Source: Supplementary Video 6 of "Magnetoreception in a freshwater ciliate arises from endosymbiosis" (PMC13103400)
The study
The authors use a magnet to collect magnetically responsive single-celled eukaryotes from river sediment in France (mainly the Dordogne River) and study their structure, identity and contents by light, electron, confocal and X-ray microscopy and by sequencing. The protist is an uncultured ciliate they call HBD-1, rod-shaped, about 27 µm long and 11 µm wide.

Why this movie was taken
It is part of the basic light-microscope description of the cell and the inclusions seen inside it. One cell is filmed between slide and coverslip. No stain or fluorescent marker is mentioned, so colours are those of the transmitted-light image. The paper describes cilia around the cell, a contrasted front part and greenish to brownish inclusions in the cytoplasm. Single panel. The observation lasted several minutes, but the movie is cut at about its eighth second and resumes a few minutes later, so time is not continuous. No clock or scale bar is visible in the frames supplied; frame interval and exact sampling site are not stated.

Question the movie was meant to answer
What do the cell and its contents look like at the start and later in the observation, and what, if anything, changes?

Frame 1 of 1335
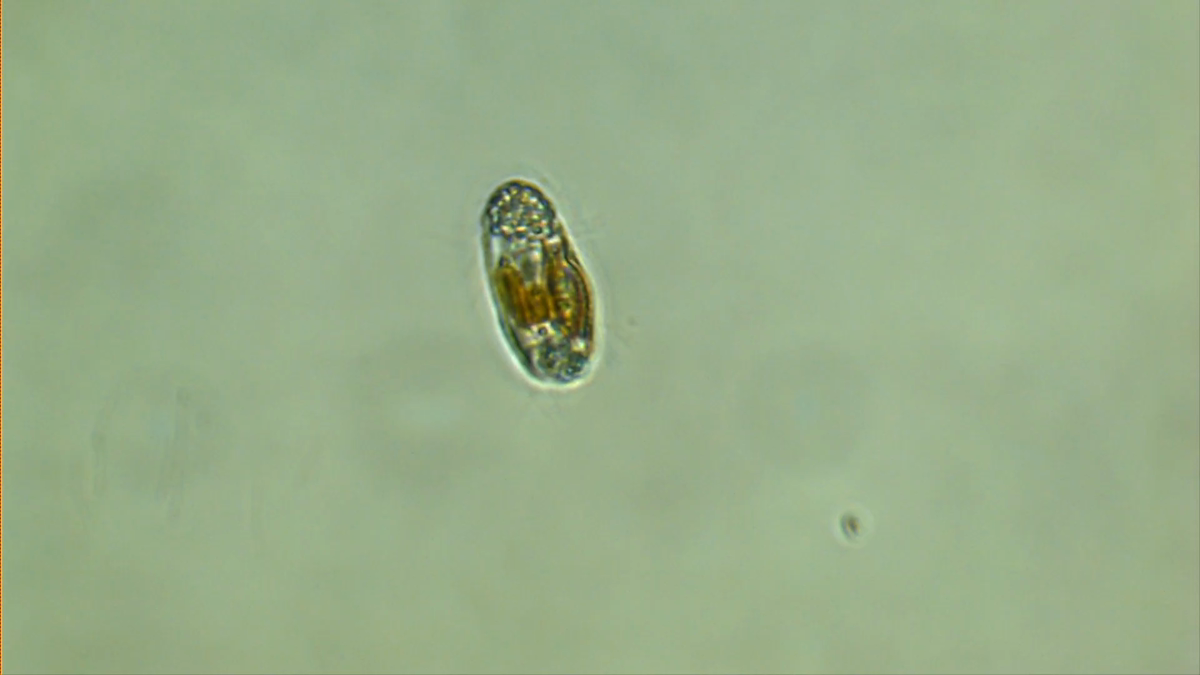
This is a single free-living ciliate, HBD-1, whose body is one cell enclosed by a firm cortex that keeps it rod-shaped. In ciliates generally, beating cilia drive swimming and often feeding, prey is digested in food vacuoles, and a contractile vacuole expels the water that enters by osmosis in fresh water. This species also responds to a magnet, but transmitted light alone cannot show what makes it magnetic. The movie asks what the cell holds, and whether it keeps its form and contents over minutes under a coverslip.

At the start the cell looks intact: its outline is smooth and continuous, and fine cilia project faintly from its flanks. One rounded end is packed with refractile granules, probably the contrasted front described for this ciliate. Behind it, a clearer zone gives way to elongated, strongly pigmented bodies lying roughly along the cell's length, and the opposite end is granular again. The natural pigment and stiff, rod-like form of these bodies would fit ingested diatoms or other algae, though retained plastids or symbionts remain possible. The cytoplasm is thus crowded but still contained. One frame cannot show whether the cilia are beating or the inclusions are being digested.

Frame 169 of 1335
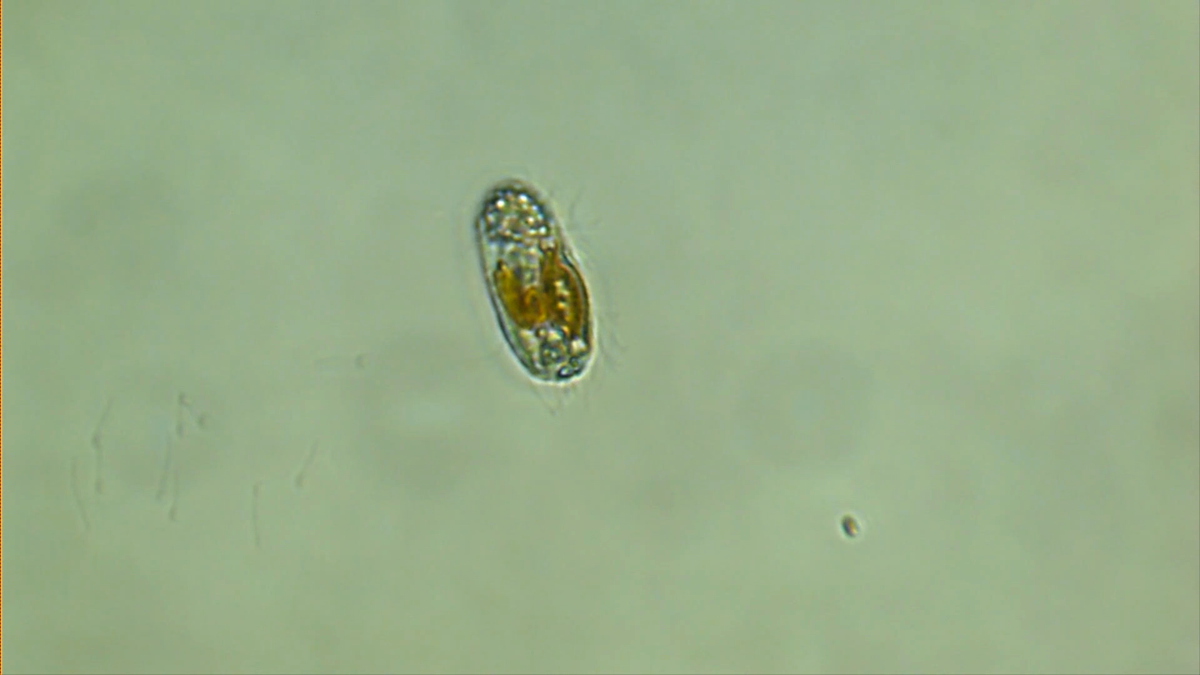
The ciliate is holding its place and shape, with no sign of swimming, swelling or leakage. The plane of focus has moved, so the apparent rearrangement inside is mostly a different depth of the same cell; a particle outside it sharpens at the same time.

This depth reveals separate, splayed cilia along one flank and around the end opposite the granular cap. They keep nearly the same positions over dozens of frames, so most are stalled or barely moving, probably from confinement or contact with the glass. The exception is a small projection at the pole opposite the cap, which changes place every few frames: probably one or a few cilia still beating, although a jostled particle is possible. Similar thin, knob-ended filaments lie still on the glass some distance from the cell. They could be shed cilia, since ciliates such as Paramecium can shed theirs (PMC7093003), or unrelated stalked bacteria.

The granules in the cap now resolve as discrete refractile bodies. The pigmented inclusions remain in the middle of the cell: one looks curved, which could be a single bent body or two overlapping in depth, and another along the flank carries a row of bright granules. No digestion or expulsion is visible.

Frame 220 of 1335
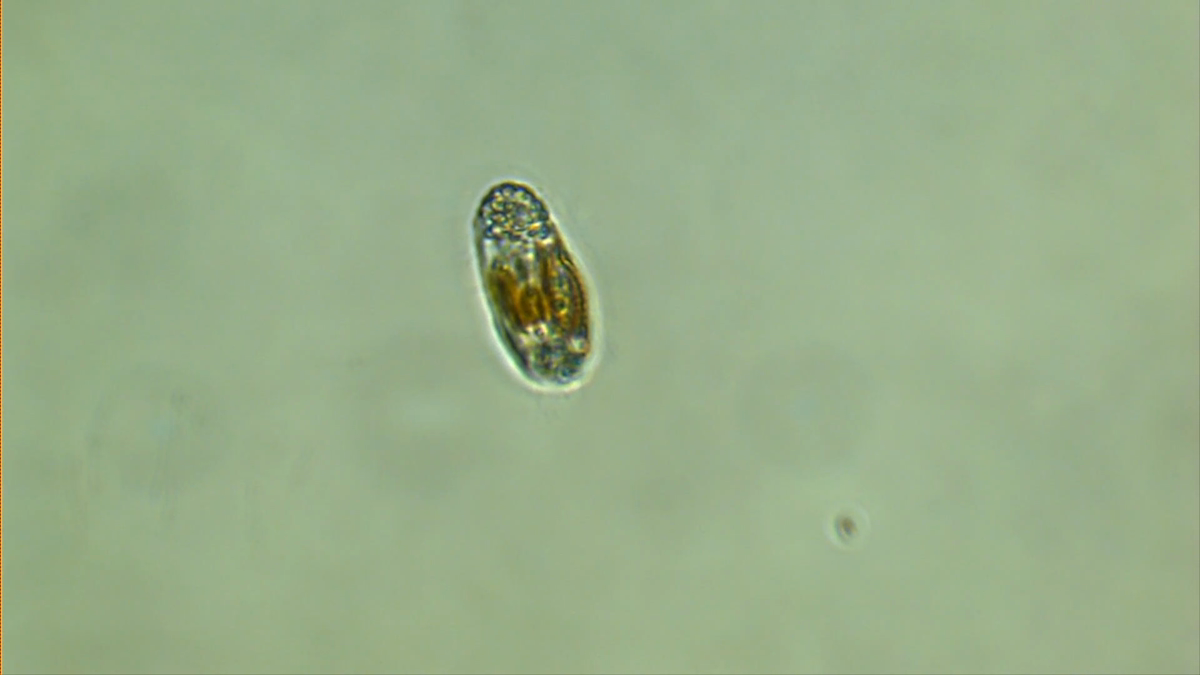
The ciliate remains stationary and keeps its shape, and its contents do not visibly change. The focus is passing through another depth of the cell: granules and pigmented bodies shift in appearance gradually and together, while the outside particle blurs. The cilia fade for the same reason, so this is no evidence that they were lost or resumed beating.

This depth shows the cap filled with many small, closely packed granules that stay sharply separated from the clear zone behind. With no sign of streaming between the two, something probably holds the granules there, though what they are made of cannot be told from transmitted light.

The pigmented mass in mid-cell now looks like several elongated bodies side by side, so the curved inclusion noted earlier may have been neighbouring bodies overlapping in depth. That again favours several algal cells or plastids packed lengthwise, without deciding between food and retained partners.

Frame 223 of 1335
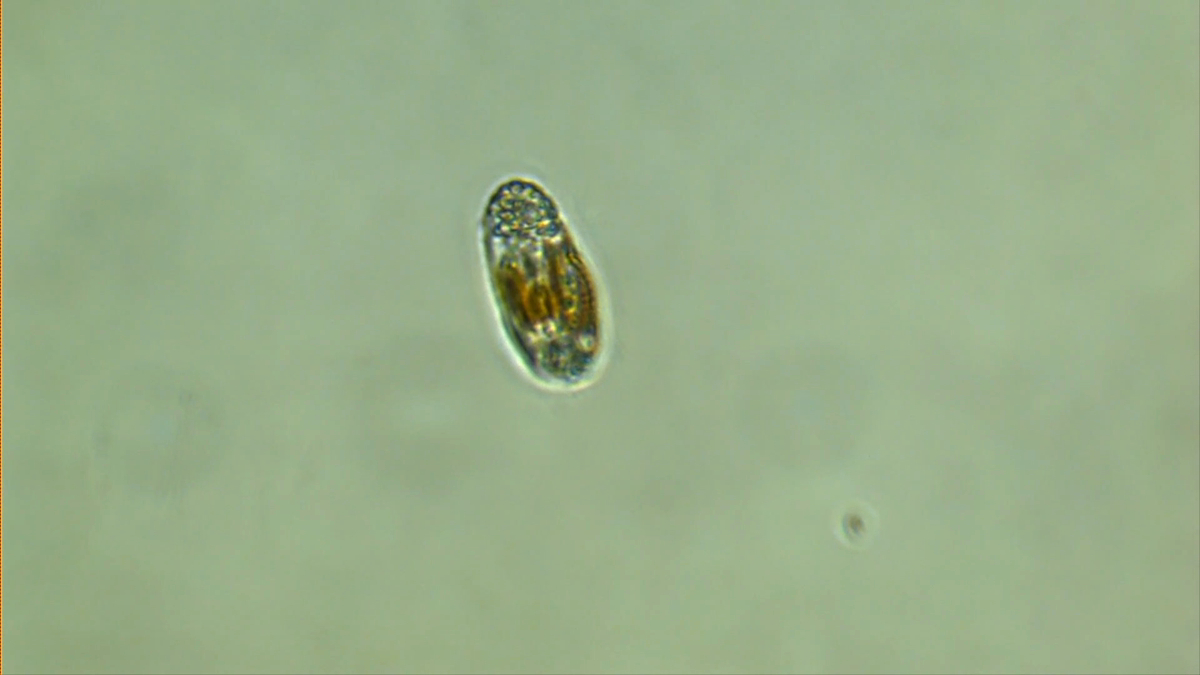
The ciliate is not swimming: it and the loose particle outside shift together by about the same small distance, so the slide or the surrounding fluid probably moved and carried both. The cell keeps its orientation, outline and length, and nothing leaks from it. That fits the weak or stalled ciliary propulsion suggested earlier, although individual cilia cannot be followed at this depth.

Inside, the granular cap, the clear zone and the lengthwise pigmented bodies keep the same arrangement, with no sign of streaming. A small, clear, rounded body near the end opposite the cap now looks more ring-like, but this is probably a slight focus change. It could be a vacuole or a refractile droplet. Only repeated filling and emptying would identify it as a contractile vacuole, and this interval is too short to show that.

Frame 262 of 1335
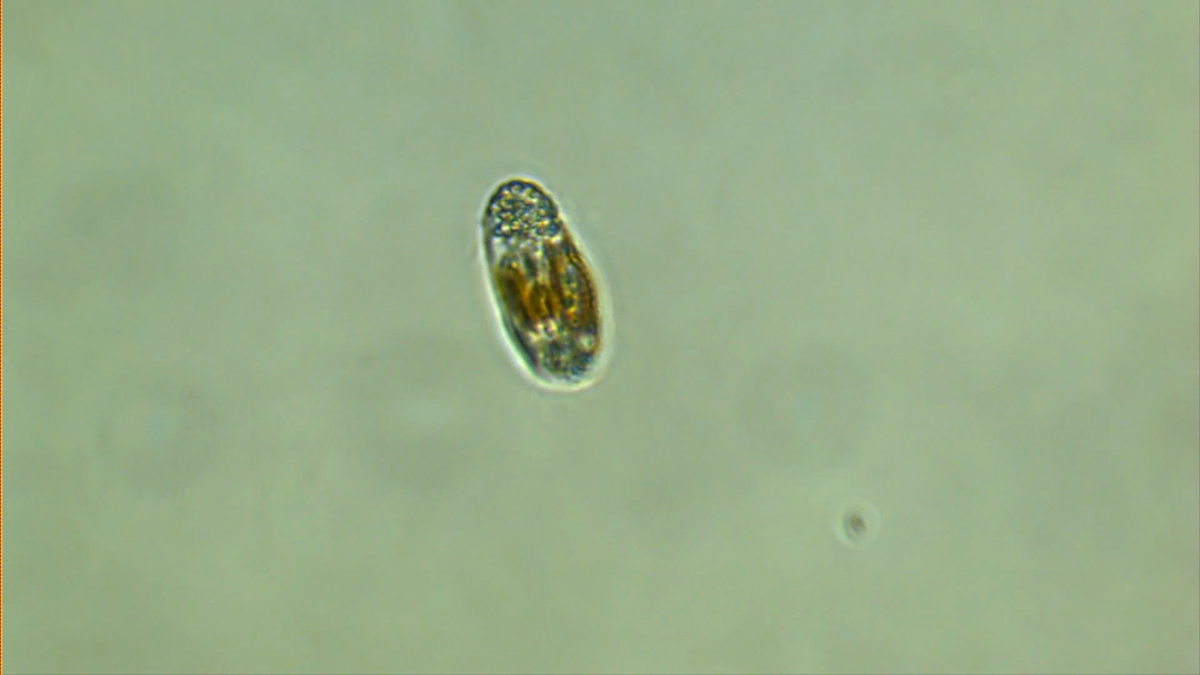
The ciliate neither swims nor turns, and it keeps its outline. Over this stretch there is no visible swelling, leakage or expulsion, so the cortex still holds the cell's shape and the contents stay in place. Fine hair-like traces at the margin are too faint and inconsistent to show whether cilia are beating; a stationary cell could still have weakly moving cilia.

The granules remain confined to the cap, and the pigmented bodies keep their places beside one another. Small differences in how individual granules look are no larger than focus and image flicker, so they are not evidence of streaming or digestion. The clear, rounded body near the opposite end also persists at much the same size, with no filling or emptying. That leaves both a droplet and a resting vacuole possible. This continuity also gives no sign that the jump of several minutes falls within this interval.

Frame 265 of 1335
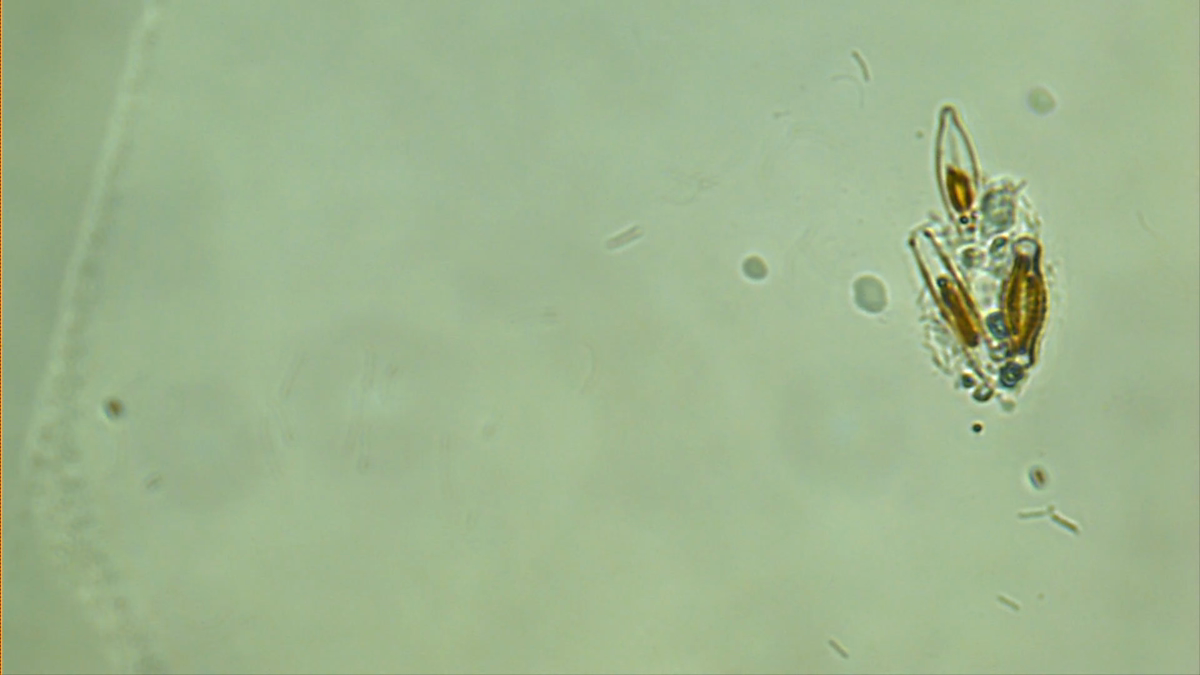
The ciliate has come apart during the missing minutes, assuming this is the same cell after the cut. The smooth cortical outline and packed granular cap are gone, leaving a loose cluster of vesicles, refractile globules and ragged material, with a fringe that may include cilia. The rupture itself is not shown; compression, drying or osmotic swelling under the coverslip could each have caused it. Another cell in this study, filmed between slide and coverslip (Supplementary Video 3), is already rounded and widens by about a sixth before it breaks apart, which favours swelling or flattening here too.

The disintegration exposes what the pigmented bodies were: at least three diatoms, recognisable by their rigid, tapered or round-ended silica cases, which outlast the soft cytoplasm. This makes free retained plastids unlikely and strongly favours ingested prey. Two cases are largely clear, with the plastid material shrunken into one part, whereas the third remains much fuller. That probably reflects different stages of digestion, although damage during lysis could also contract plastids.

Short, stiff rods lie in and around the debris, whereas none were visible around the intact cell. They are probably bacteria, and may well have been released from the ciliate, because the X-ray volume of another cell (Supplementary Video 7) contains rod-shaped, magnetosome-producing bacteria. Bacteria already in the water cannot be excluded, as the field may have moved during the cut.

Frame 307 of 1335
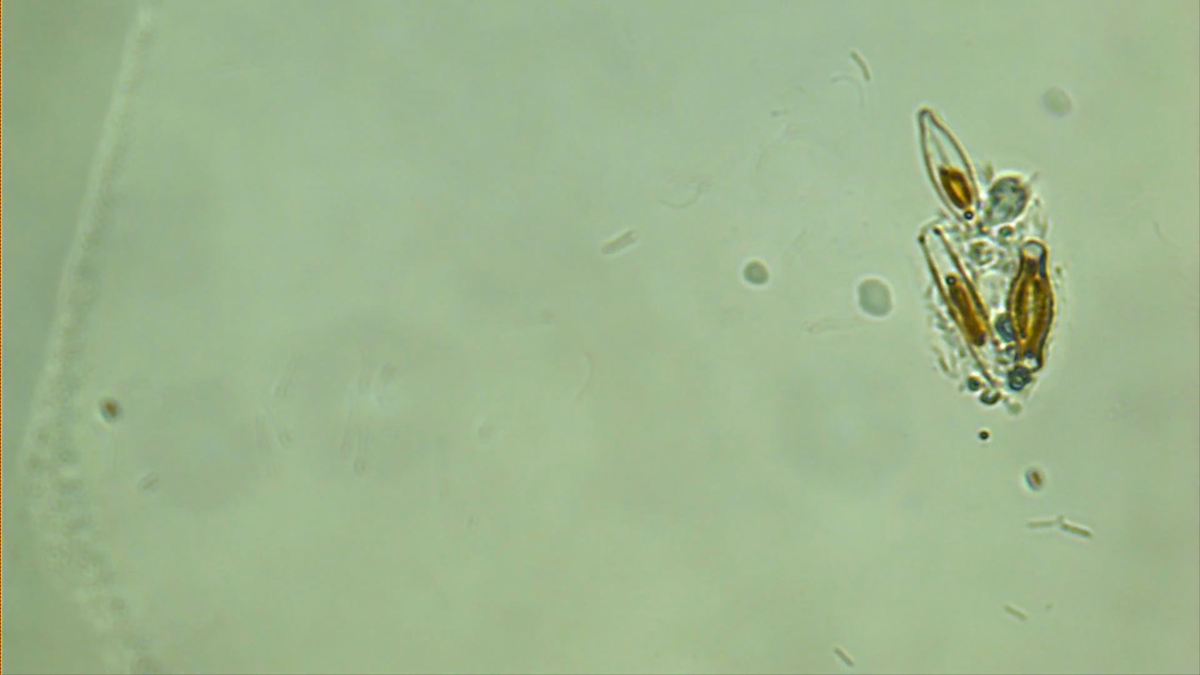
The ciliate's remains are loosening, with no sign that the cell reseals or recovers. The diatom at one end tilts further outward, mostly in two small steps, while its inner end stays lodged in the debris. It pivots rather than sliding along its length, so this is probably passive movement by fluid or a giving remnant of cytoplasm, not diatom gliding. Nearby bacteria also shift and turn slightly. The other two diatoms largely keep their places, so some residual material still holds the cluster together.

The pigmented contents of all three diatoms look the same size and shape, which suggests that the contrast between the emptier and fuller cases arose earlier, during digestion or the unseen rupture. A granular rounded body beside the tilting diatom now stands out more sharply, partly through focus. It could be a nucleus or a food vacuole, but without a stain this remains a guess. The fringe of possible cilia shows no clear beating.

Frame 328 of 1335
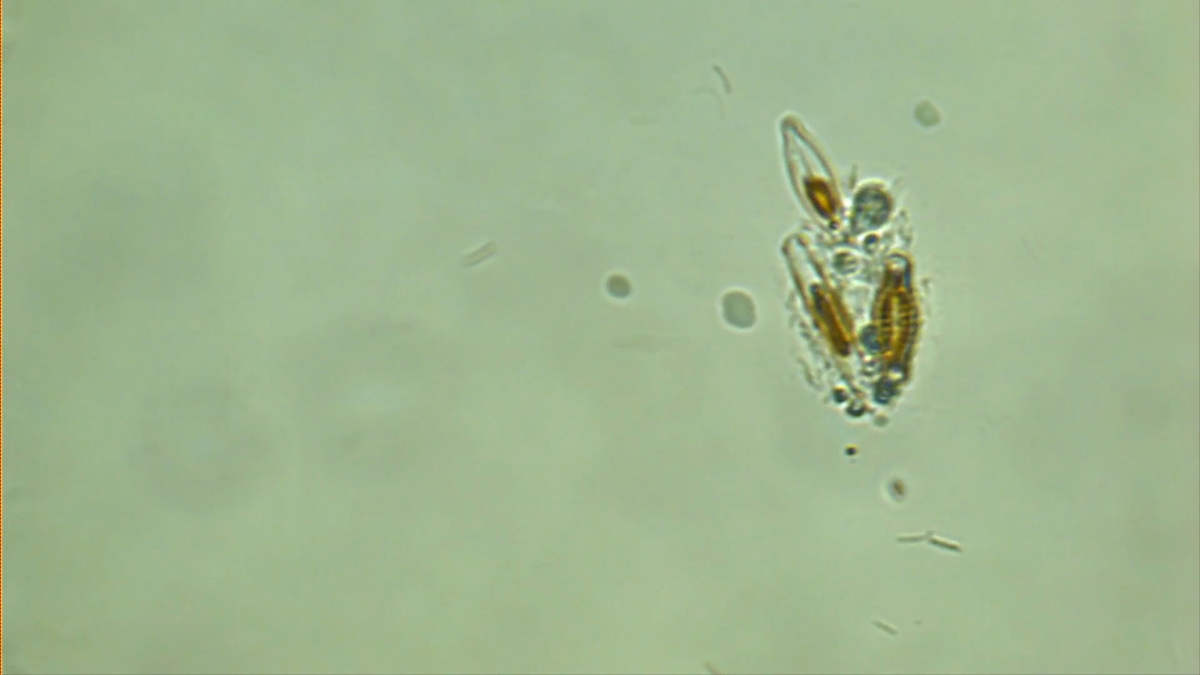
The ciliate's remains loosen only slightly further, at about the slow rate seen before. The diatoms, freed globules and nearby bacteria all travel the same way by nearly the same distance, so the slide was probably moved to re-centre them; nothing is swimming or gliding. Once that shared shift is allowed for, the two partly emptied diatoms and the granular body edge away from the fullest diatom by a few tenths of a micrometre, taking the intact cell as 27 µm long. The outward-tilted diatom keeps its angle, and residual cytoplasm or membrane probably still links the cluster.

A new focal depth brings out fine cross-bars on the fullest diatom, hardly seen in the previous view. These are probably the ribs or rows of pores in its silica wall, which strengthens its identification as a pennate diatom and shows that its case survived both ingestion and the ciliate's rupture. Its pigment still fills most of that case, while the other two keep their contracted contents, with no sign of further digestion or leakage. Small round droplets beside the pigment fade with the focus, so they were not lost; they may be the diatoms' oil reserves.

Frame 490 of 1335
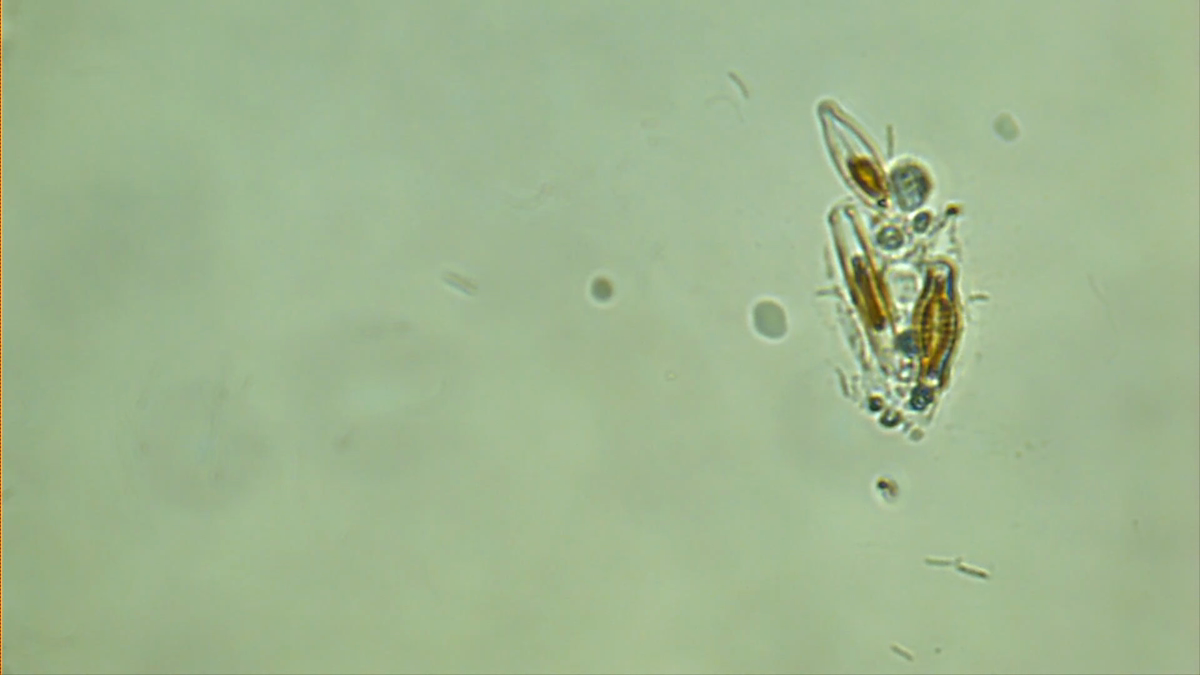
The ciliate's remains keep loosening, and the separation speeds up. The two partly emptied diatoms and the granular rounded body creep away from the fullest diatom, which stays with the globules at the far end. The cluster lengthens by about a tenth, roughly twice as fast at the end as at the start but without a burst, and nothing large breaks away. That fits slow yielding of residual cytoplasm or membrane. Free particles nearby now drift in different directions, so uneven flow is probably pulling on the debris. The diatoms separate as parts of the two halves, which makes active gliding unlikely.

The pigment in each diatom stays about the same size, giving no sign of further digestion. A focus change shows the fullest case as waisted, with narrow, clear ends around a swollen pigmented middle, so it was less completely filled than it seemed. Fine projections at the margins could be remaining cilia or attached bacteria; none visibly drives the remains.

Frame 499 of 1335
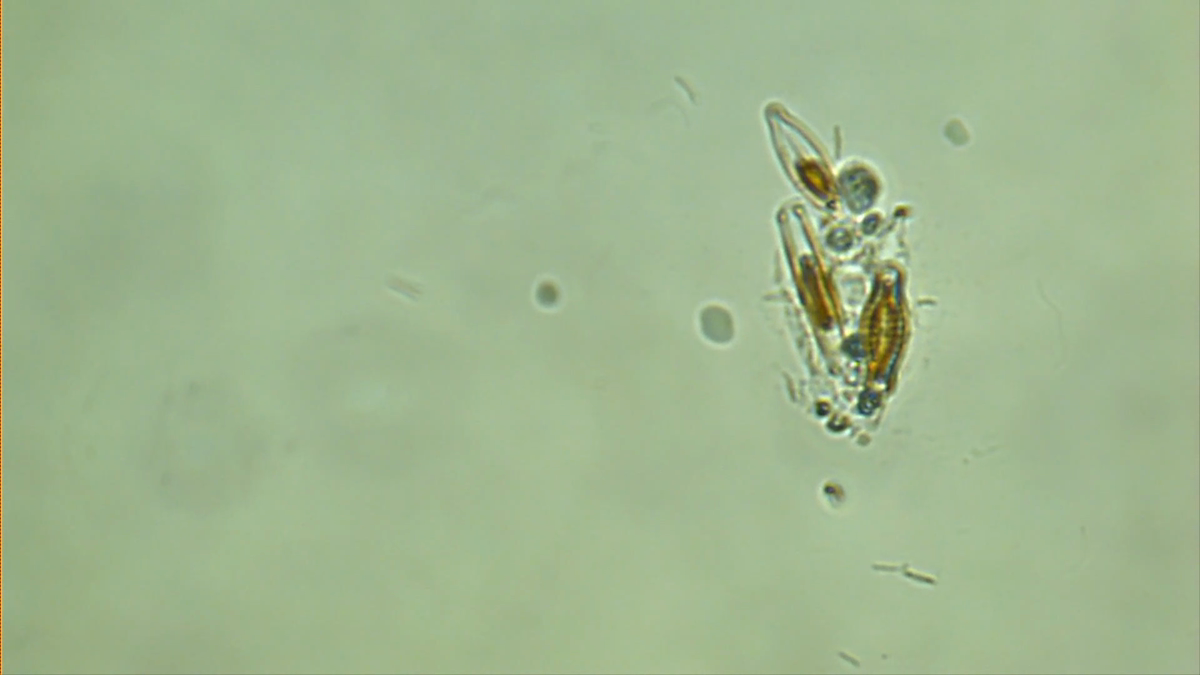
The ciliate's remains go on loosening over this short interval, at least as fast as just before. The three diatoms, granular body, globules and surrounding bacteria all shift together by a large distance, including rods well away from the debris, so the slide was probably moved. Beneath that shared shift the elongated diatom draws away from the fullest one by about half a micrometre, taking the intact cell as 27 µm long, and the outward-tilted diatom follows by rather less. The slow yielding of residual cytoplasm or membrane therefore continues while the slide moves; none of this is swimming, gliding or recovery.

The diatoms' pigment keeps its size and position inside each case, with no leakage. The cross-bars on the fullest diatom remain clear across its swollen middle, supporting the reading of a ribbed or pore-lined silica wall still intact after the ciliate's rupture. The short projections on either flank keep their positions, with no beat visible.

